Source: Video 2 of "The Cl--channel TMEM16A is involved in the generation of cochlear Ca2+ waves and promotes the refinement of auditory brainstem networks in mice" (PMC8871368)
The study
The authors delete Ano1, the gene for the Ca2+-activated Cl- channel TMEM16A, in the mouse inner ear (Ano1 fl/fl x Pax2-Cre, 'cKO') and examine the cochlea before hearing onset and auditory brainstem neurons before and shortly after it.

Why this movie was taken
It compares calcium activity, with no stimulus described, in acutely isolated cochleae loaded with the calcium dye Fura-2 AM (340/380 nm ratio imaging). Top panel: wildtype ('wt mouse', P7). Bottom panel: cKO littermate ('16A cochlea spec. KO mouse'). Both are top views of part of a cochlear turn; lines at the right mark the extent of Kölliker's organ (KÖ), which contains the inner supporting cells, and the inner hair cell region (IHC). Green shows the processed calcium signal: each frame was compared by subtraction with the average of the five preceding frames, so it emphasises changes, not absolute calcium. One image per second, played at seven images per second; file frames include repeats. No clock or scale bar is visible in the frames supplied.

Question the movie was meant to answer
Where, how often and over what area does calcium change in each cochlea, and do the two genotypes differ?

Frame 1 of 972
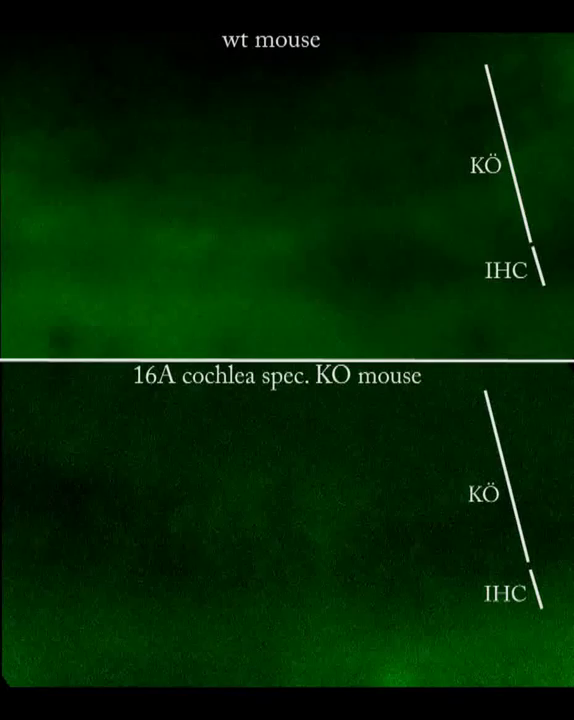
These two pieces of prehearing cochlea contain the machinery that drives the auditory pathway before sound can. Kölliker's organ is a transient epithelium of columnar inner supporting cells, coupled by gap junctions and lying beside the single row of inner hair cells. In other work, supporting cells spontaneously release ATP, probably through connexin hemichannels. The ATP activates P2Y1 receptors on the same cells and their neighbours, and IP3 then releases Ca2+ from the ER, so calcium rises spread as a wave. That Ca2+ opens TMEM16A. Cl- leaves, K+ and water follow, the supporting cells shrink, and the released K+ depolarizes nearby hair cells, which fire and excite spiral ganglion neurons [PMC7015667].

TMEM16A is thus usually placed downstream of calcium. Deleting it tests whether the channel also feeds back on how often calcium waves start or how far they spread, perhaps through cell volume, ion or ATP release.

The wildtype may already be inside an event: signal covers the hair-cell side of Kölliker's organ, the hair cell row and the tissue beyond along more than half of the imaged turn, and stops where the rest of the row is dark. A display of change should not hold such a boundary at rest, though one frame cannot show a rise. The knockout shows no bounded group of active cells, and its glow beyond the hair cells cannot be read as higher resting calcium.

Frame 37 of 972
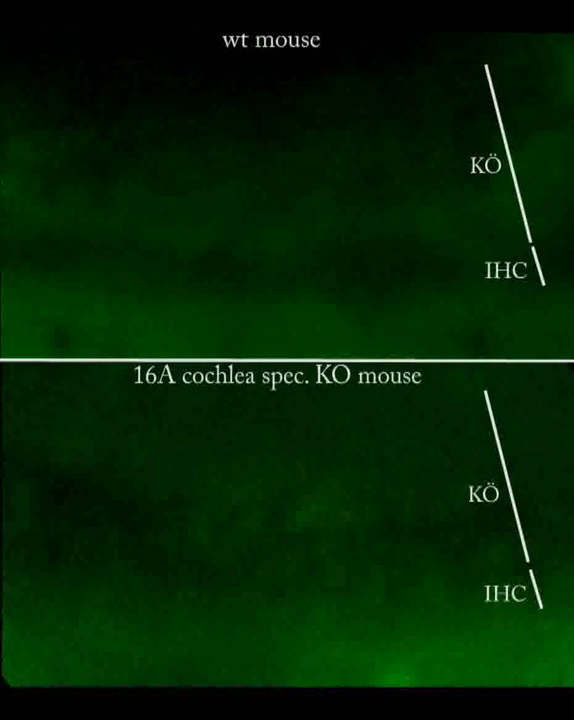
The wildtype epithelium is coming out of a calcium rise that began before the movie started. Signal over the hair-cell-side part of Kölliker's organ and the hair cell row fades to background, and it does so in order: it goes first midway along the turn and lasts some three to four seconds longer toward one end. In supporting cells, such a decline would follow as ATP is broken down, IP3 production falls, and SERCA and plasma-membrane pumps clear Ca2+. The shifting edge argues for the tail of a travelling event rather than a baseline or focus drift, although its onset was not seen and a plateau would also fade in this difference signal.

The knockout shows only faint, small patches, first near the hair cell border at one end and later within Kölliker's organ. They barely exceed the background and do not visibly spread. They may be local calcium rises in a few cells that fail to recruit neighbours, but they are too weak to establish a genotype difference.

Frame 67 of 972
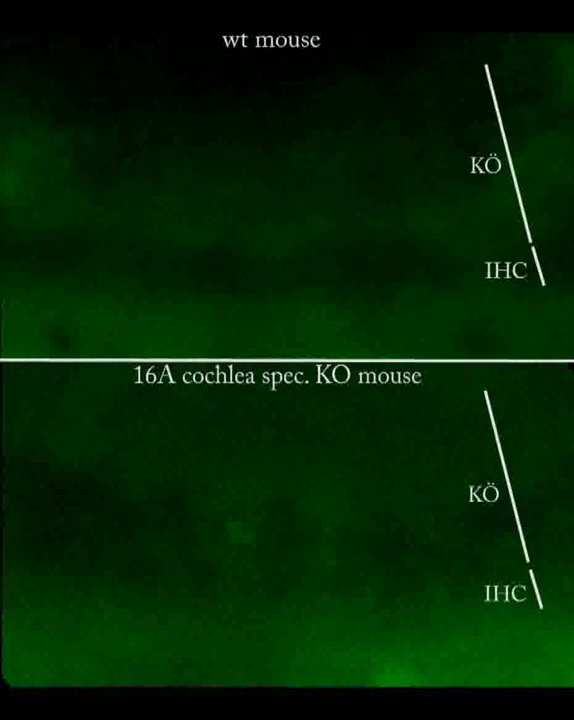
A small group of supporting cells in the knockout's Kölliker's organ probably begins a calcium rise. As the faint patch seen earlier fades, a new compact one appears at a different site, toward the hair cell side, and strengthens by the end of the interval. Its new position suggests a separate initiation rather than a travelling wave, since nothing visibly connects the two sites. If real, cells lacking TMEM16A can still raise calcium, consistent with ATP-driven store release acting upstream of the channel. Whether they can recruit neighbours is still open.

In the wildtype, Kölliker's organ brightens weakly at one edge of the imaged turn and stays so, perhaps a wave arriving from outside the field; it has not advanced, and the hair cell region remains quiet.

The glow beyond the hair cells hardly changes in either genotype, so it is probably standing background rather than calcium activity.

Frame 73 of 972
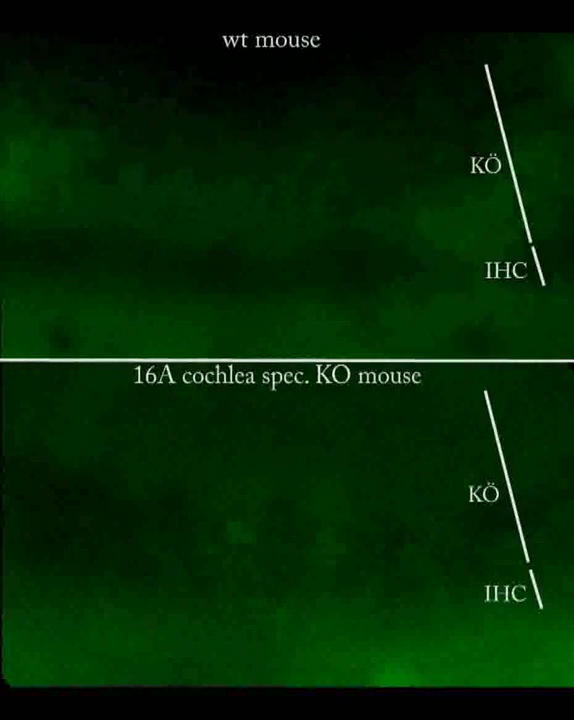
The wildtype supporting cells are probably entering a calcium rise that recruits more of Kölliker's organ. The weak signal at one end of the imaged turn strengthens and extends inward, which supports the earlier idea of activity entering from outside the field. Near the opposite end, a second broad patch appears on the hair cell side of Kölliker's organ, with the tissue between only faintly brighter. The two probably started separately: both rise within about one or two recorded images, whereas ordinary waves in mouse cochleae of this age expanded by only about 80–130 µm² per second in other work [PMC6262317]. A slight focus shift could add to so diffuse a change. The hair cell region stays dark, so there is no sign yet that the hair cells respond.

In the knockout, the compact group of supporting cells stays faintly active without visibly enlarging. This fits a local rise that fails to recruit neighbours, but the interval is too short to blame loss of TMEM16A.

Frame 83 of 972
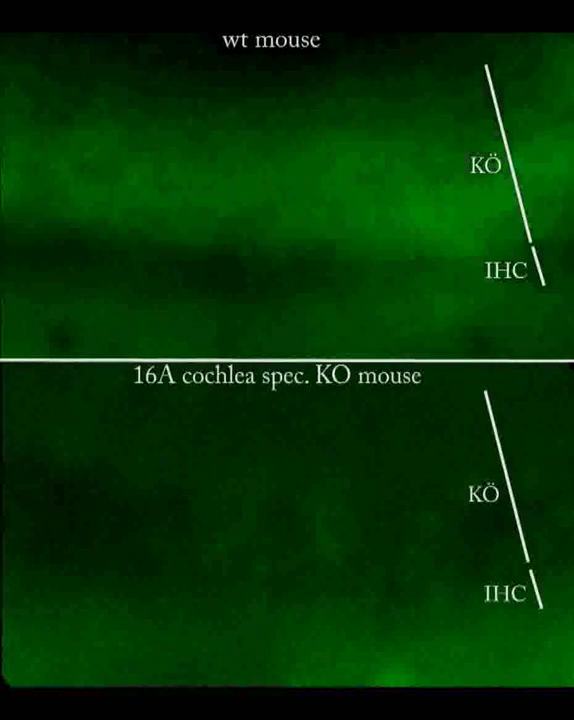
The wildtype supporting cells now raise calcium together along nearly the whole imaged stretch of Kölliker's organ. The two earlier patches and the tissue between them merge into one band, strongest on the hair cell side where the second patch began. Both ends reach half of their rise only about one second before the middle, so neither one front nor slow ATP relay from the two ends easily explains the filling. Many start sites, a fast electrical or gap-junction signal between the coupled cells, or tissue movement are possible. The band follows the epithelium, which makes a simple brightness drift less likely, though a focus shift could still contribute.

Beside the strongest activity, signal also rises in and beyond the hair cell region, while the rest of the row stays dark. Local K+ release may be driving Ca2+ entry into nearby hair cells, but supporting cells around the hair cells, or blur from the bright band, could look the same.

In the knockout, the compact group fades without recruiting its neighbours, and a faint patch beside it stays weak. This contrast fits a role for TMEM16A in spread, but it rests on one event per cochlea.

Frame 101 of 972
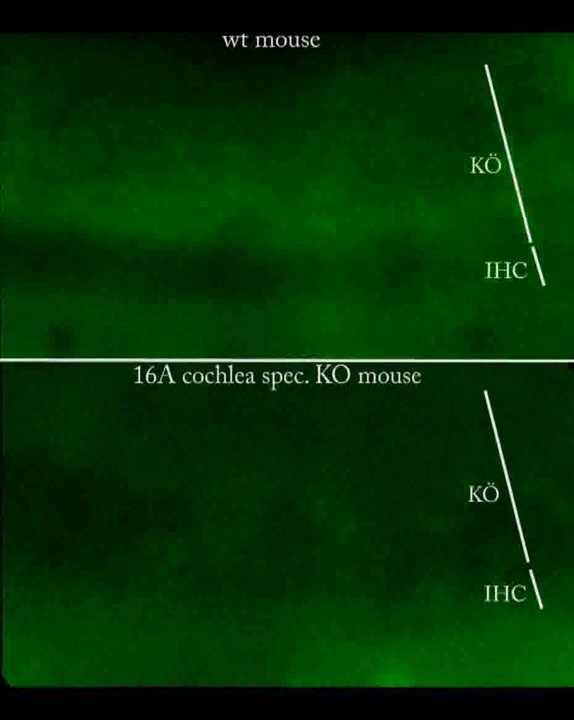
The wildtype supporting cells are passing the peak of their shared calcium rise, with the strongest change shifting along the turn. The signal first fades where the hair-cell-side patch began, while cells toward the middle and opposite end of Kölliker's organ briefly become the most active; then the whole band dims. The peaks differ by only about one recorded image, so this order shows a direction but is weak evidence for ATP relay.

The dimming need not mean that pumps have already cleared Ca2+: a sustained rise also fades here once it enters the five-frame average. That caution applies equally to the decline at the start of the movie.

Signal in and beyond the hair cell row fades at the start end but advances part of the way along the row, over about two seconds, more slowly than the neighbouring band filled. A separate speed is hard to explain by blur, so cells in the row, hair cells or the supporting cells around them, are probably active themselves.

The knockout's supporting cells show only faint, unstable patches and no spreading event, so the contrast still rests on one wildtype wave.

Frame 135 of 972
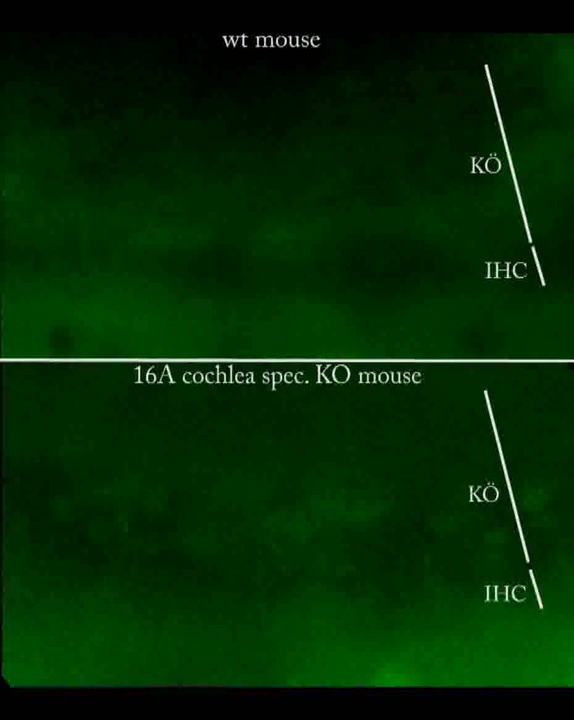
The knockout's supporting cells now produce their clearest calcium rise so far, at two separate sites in Kölliker's organ. A larger group midway along the imaged turn and a smaller one toward one end appear together, then fade, and weaker patches show at the other end. The larger group broadens slightly, but the tissue between the sites stays quiet and the hair cell region shows no distinct response. This strengthens the earlier reading that store release can still start without TMEM16A, while ATP relay recruits only a few neighbours. Whether the sites truly started together is open, because faint detail in this file is renewed only every two to three recorded images. The fading may partly reflect the rise entering the five-frame average.

The wildtype wave is not quite over. As the band in Kölliker's organ dies away, a weak rise appears in the hair cell row and beyond it at the end opposite the start, where the row had been dark, and outlasts the band there. It is too late to be blur from the band's peak, so ATP or K+ probably reached cells around the row with a delay.

So far the genotypes differ more in area than in whether events start, with few events in each.

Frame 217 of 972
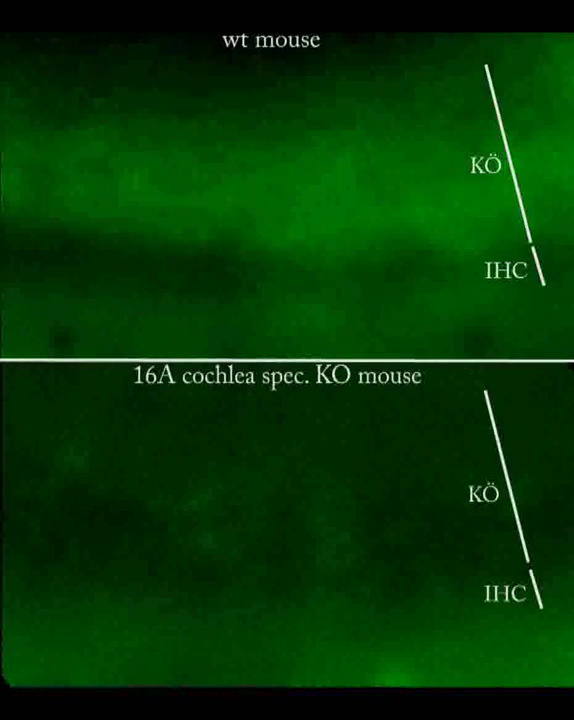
The wildtype launches a second, stronger calcium rise after a quiet pause, and it begins at the hair cell row. A compact patch near one end of the imaged turn straddles the hair-cell edge of Kölliker's organ, the row and the tissue beyond, and for the first second or so the row is the strongest part. The supporting cells of Kölliker's organ then overtake it and within a few recorded images the whole imaged stretch is active. Because the row leads, K+ from an already active Kölliker's organ cannot be the first trigger here; the border and phalangeal supporting cells that surround the hair cells, or the hair cells themselves, probably started it. The pause fits P2Y1 recovery and ER refilling.

The opposite end and the middle rise almost together, within about a second of the start end's rapid rise. ATP relay alone looks too slow, so further starts, activity from outside the field, a fast signal through gap junctions or tissue movement may contribute. The far part of the row stays dark beside the bright band.

The knockout's two groups fade, leaving weak, scattered patches without spread. A role for TMEM16A in recruitment now rests on two wildtype waves against none, still from one cochlea each.

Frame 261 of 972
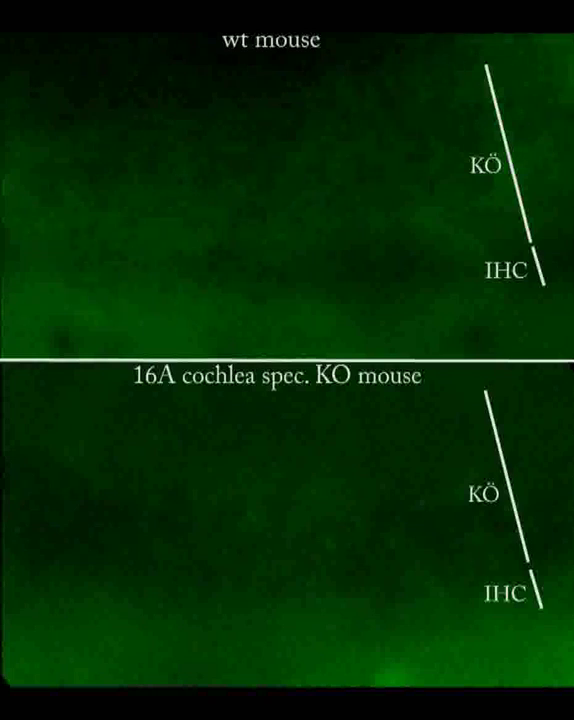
The wildtype supporting cells are finishing their second shared calcium rise, and it ends in an order that suggests spread along the turn. Signal falls first at the end of Kölliker's organ where the compact patch began, while cells midway and then toward the opposite end stay active longest. The last activity narrows to a small strip on the hair cell side before the epithelium goes quiet.

The hair cell row and the tissue beyond carry a front of their own. It advances from midway to the opposite end over about five seconds, while the far row had stayed dark under the brightest part of the band, and it outlasts the band there. Blur from Kölliker's organ cannot produce that delay. ATP or K+ is probably passing from cell to cell around the hair cells, so the row responds at relay-like speed after the supporting cells of Kölliker's organ filled almost at once. Which cells in the row respond is not resolved.

The difference display cannot tell Ca2+ clearance by pumps from a plateau. The knockout's supporting cells show only a faint, brief patch at a slightly different site, which recruits no neighbours. The tally stays at two wildtype waves against none.

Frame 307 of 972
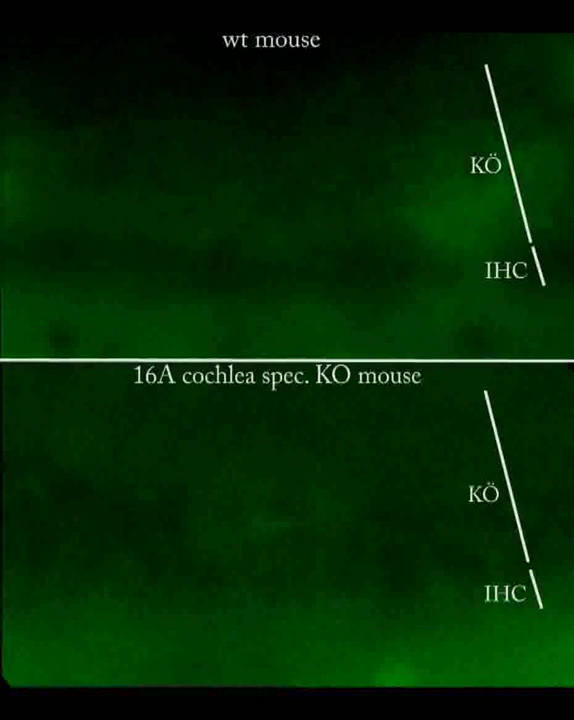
The wildtype supporting cells pause, then start a third calcium rise that, for now, looks like a local wave. It begins faintly on the hair cell side of Kölliker's organ, near the end where the second wave began. Over several recorded images it strengthens and widens, mainly away from the hair cells and toward that end of the turn. This graded growth fits ATP relay between neighbours better than the very fast filling of the second wave. The repeated site suggests a favoured start region, perhaps cells that readily release ATP.

A weak separate glow at the opposite end of the epithelium could be another start or incoming activity. Signal rises slightly in the hair cell region beside the main patch, where a K+-driven response still cannot be told from blur.

The knockout's supporting cells show only faint, shifting patches midway along Kölliker's organ, with no coherent spread. The repeated wildtype recruitment strengthens the contrast, though not its cause.

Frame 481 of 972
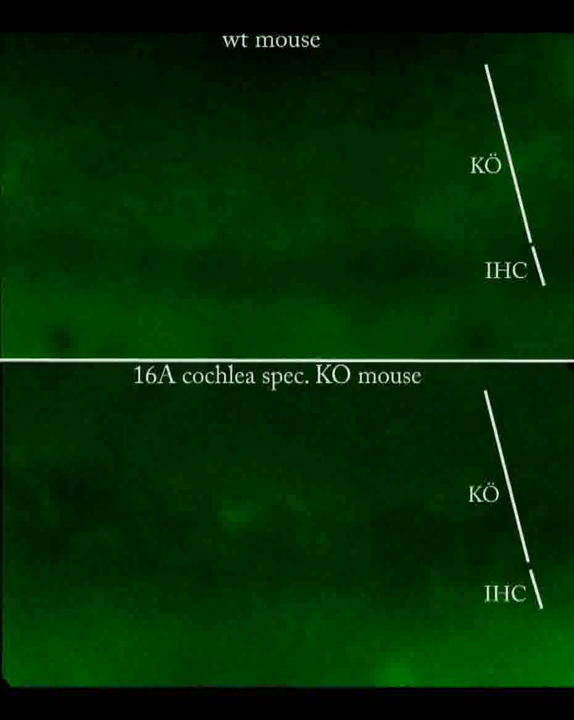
The wildtype supporting cells complete their third shared calcium rise and then a fourth, each separated by quiet. Both grow from a local start on the hair cell side at the same end. In both, the opposite end then brightens before the middle, and activity peaks last midway before subsiding. A recurring start region is therefore likely, but a single ATP relay along the epithelium would have reached the middle first; a second start or activity entering from outside probably meets it. P2Y1 recovery and ER refilling probably set the pauses.

Much of the hair cell row stays dark right beside the bright band, so blur contributes little. Signal in and beyond the row rises weakly late in the third wave, and more clearly in the fourth toward the end opposite the start, but its cellular source is unresolved.

The knockout's supporting cells produce a distinct compact rise toward one end of Kölliker's organ, later one to one side of the middle, and now a smaller one midway. Brief, weak rises also touch its hair cell border, near one end and then near the other. None visibly recruits distant neighbours. Four wildtype waves against none strengthen the case for TMEM16A aiding spread, perhaps through volume-dependent ATP release, still from one cochlea each.

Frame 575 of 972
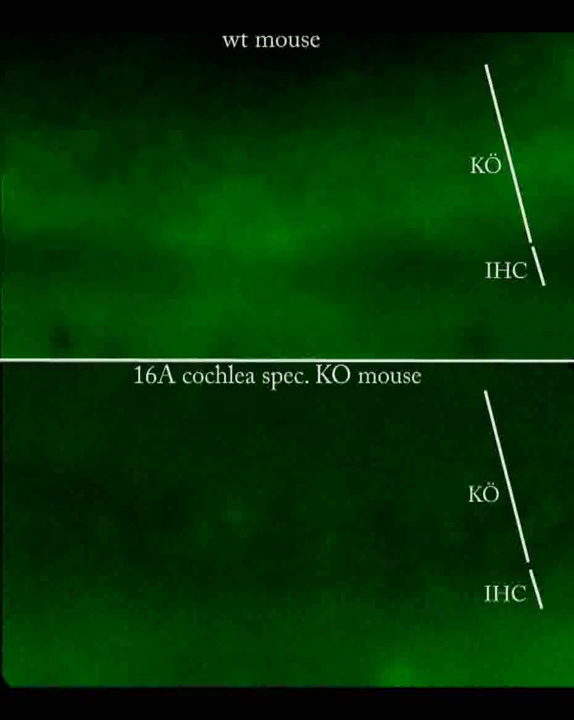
The wildtype supporting cells stay quiet, then launch a fifth calcium wave from a new place. Signal appears along the hair cell border of Kölliker's organ from midway toward one end and, within the same one or two recorded images, in the adjacent hair cell row and beyond. It concentrates midway, where for about four seconds the row is the strongest part; only then do the deeper cells of Kölliker's organ join, toward both ends. So the wave probably starts among the supporting cells around the hair cells, or in the hair cells, and then recruits Kölliker's organ. The midway origin weakens my idea of one favoured start region; several sites can probably initiate.

The row has just begun to dim while the neighbouring band brightens. Blur from Kölliker's organ cannot explain a row that leads and then fades first. ATP passing between the border cells would fit; K+ from deeper supporting cells comes too late to be the trigger, though K+ released locally could excite hair cells.

The knockout's midway group stays active for about twenty seconds, longer than the five-image average should allow for a plateau, suggesting repeated small rises, then fades without recruiting neighbours. The tally is now five waves against none.

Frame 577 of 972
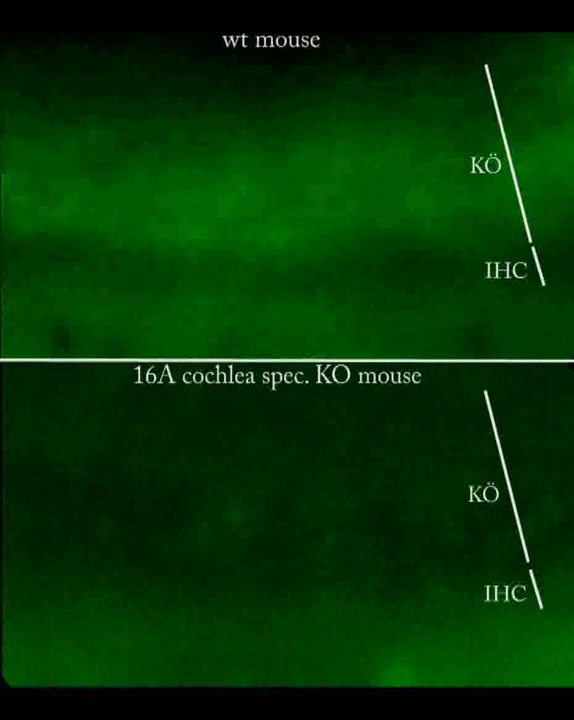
The wildtype supporting cells bring most of the imaged stretch of Kölliker's organ into the fifth wave within what is probably one recorded image, about a second. Signal rises on both sides of the midway patch and deeper into the epithelium, away from the hair cells, so the patch becomes part of a broad band. Tissue toward both ends was already weakly active, so ATP probably strengthens calcium release in cells already responding. A step this abrupt fits two-way relay from one site poorly; other starts, a fast signal through gap junctions or tissue movement as cells shrink may contribute.

The hair cell row beside the patch dims in the same step, continuing a decline already begun, while the band grows. That gradual fading is what a plateau entering the five-image average would also give, so it does not show that calcium there has fallen; it shows only that the row was recruited earlier than the deeper supporting cells. Hair cells remain a possible source, not a proven one.

The knockout's supporting cells show no visible change: one small, faint group persists midway without recruiting neighbours.

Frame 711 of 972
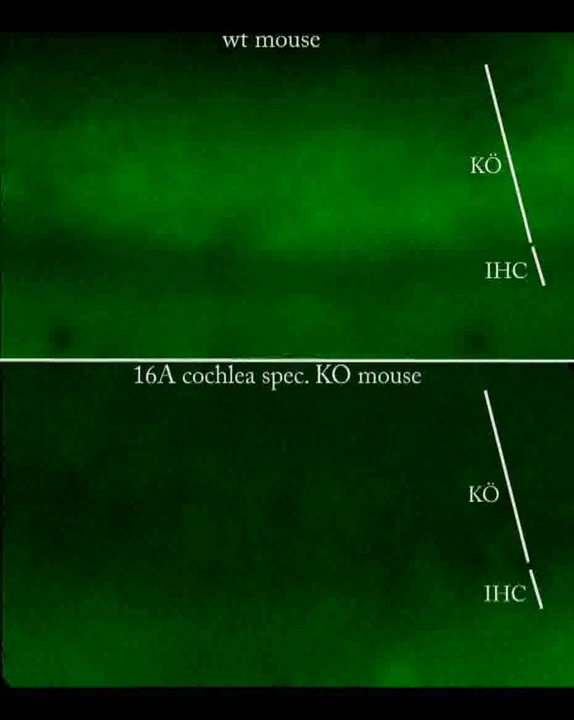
The wildtype supporting cells finish their fifth calcium wave, rest, then launch a sixth. After the band dies away to a quiet epithelium, the first new patch appears at one end of the turn, across the hair cell row and the adjacent edge of Kölliker's organ; a second, midway at the hair cell border, follows about three seconds later. The first fades while the midway patch strengthens and widens. Later nearly the whole imaged stretch is active within a few recorded images, most strongly from midway toward the end opposite the first patch. Part of the original midway patch is now dimmer than the tissue around it. Newly recruited neighbours around an earlier-activated site would look like this, so ATP relay from local starts is probable, joined by another start or incoming wave. The repeated midway origin suggests a few recurring start sites.

Much of the hair cell row stays dark beside this strong band, so a response in the row does not visibly accompany every stage of a wave.

The knockout's supporting cells produce one compact rise toward one end, deeper in Kölliker's organ, which fades without recruiting neighbours. Calcium release thus still starts without TMEM16A, but the tally of broad waves is six against none.

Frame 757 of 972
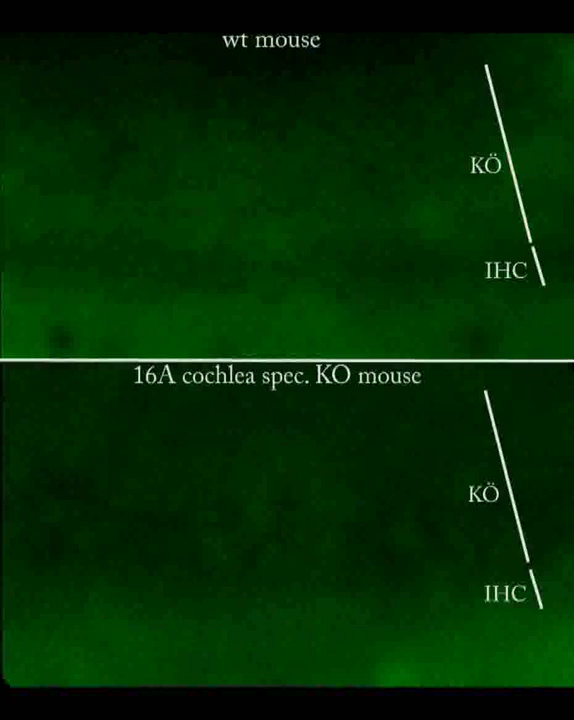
The wildtype supporting cells end their sixth wave with activity passing to the hair cell side. As the band in Kölliker's organ weakens, signal rises at its hair cell border, across the middle of the hair cell row and in the tissue beyond, where it stays strong over a few recorded images. Its peak then moves along the row toward one end of the turn over about four seconds and fades. Blur should have been worst when the band was strongest, yet much of the row was dark then, so this is a late, travelling response, as at the end of the second wave. ATP diffusing across the row probably triggers release in supporting cells around and beyond it, while accumulating K+ may drive Ca2+ entry in hair cells. Tissue movement as cells shrink could also contribute.

The knockout produces one of its broader events. At one end, a rise spans the hair-cell edge of Kölliker's organ, the hair cell region and the tissue beyond for about three seconds, then fades. It does not travel along the turn. Loss of TMEM16A therefore does not confine calcium rises to Kölliker's organ; what is missing in this cochlea is the spread, still with one cochlea per genotype.

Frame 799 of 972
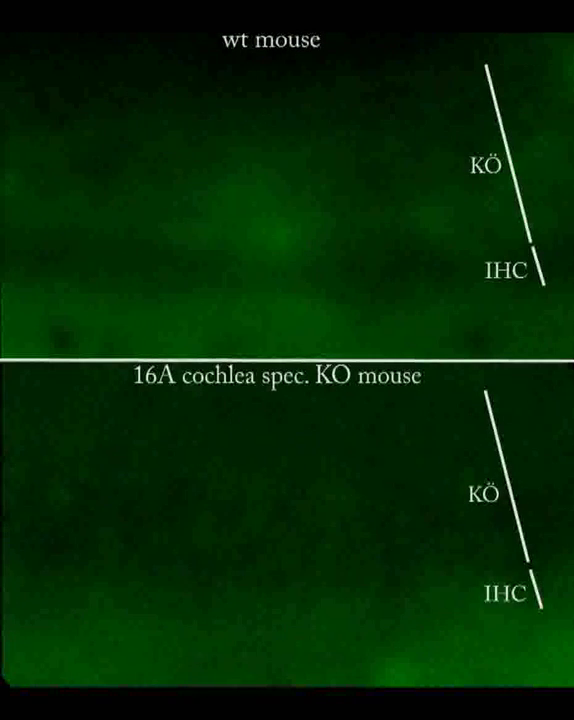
The wildtype starts a seventh calcium rise at the midway site on the hair cell border of Kölliker's organ, near where the fifth wave and the main patch of the sixth began. This recurring use suggests a group of cells that readily release ATP. At onset the signal lies as much in the adjacent hair cell row and just beyond it as in Kölliker's organ, and the row is briefly the stronger part, so the start is again at the border rather than deep in the epithelium. Over several recorded images the patch in Kölliker's organ strengthens and then holds, while the row weakens; by the end signal is just starting to reach deeper cells. This graded, one-sided growth fits ATP relay. The rise is still local, so I do not yet count it as a broad wave.

The row's lead repeats the fifth wave's sequence. It could mark hair cells excited by locally released K+, or the supporting cells around them; the source remains unresolved.

The knockout's supporting cells show only faint flecks midway, with no clear event.

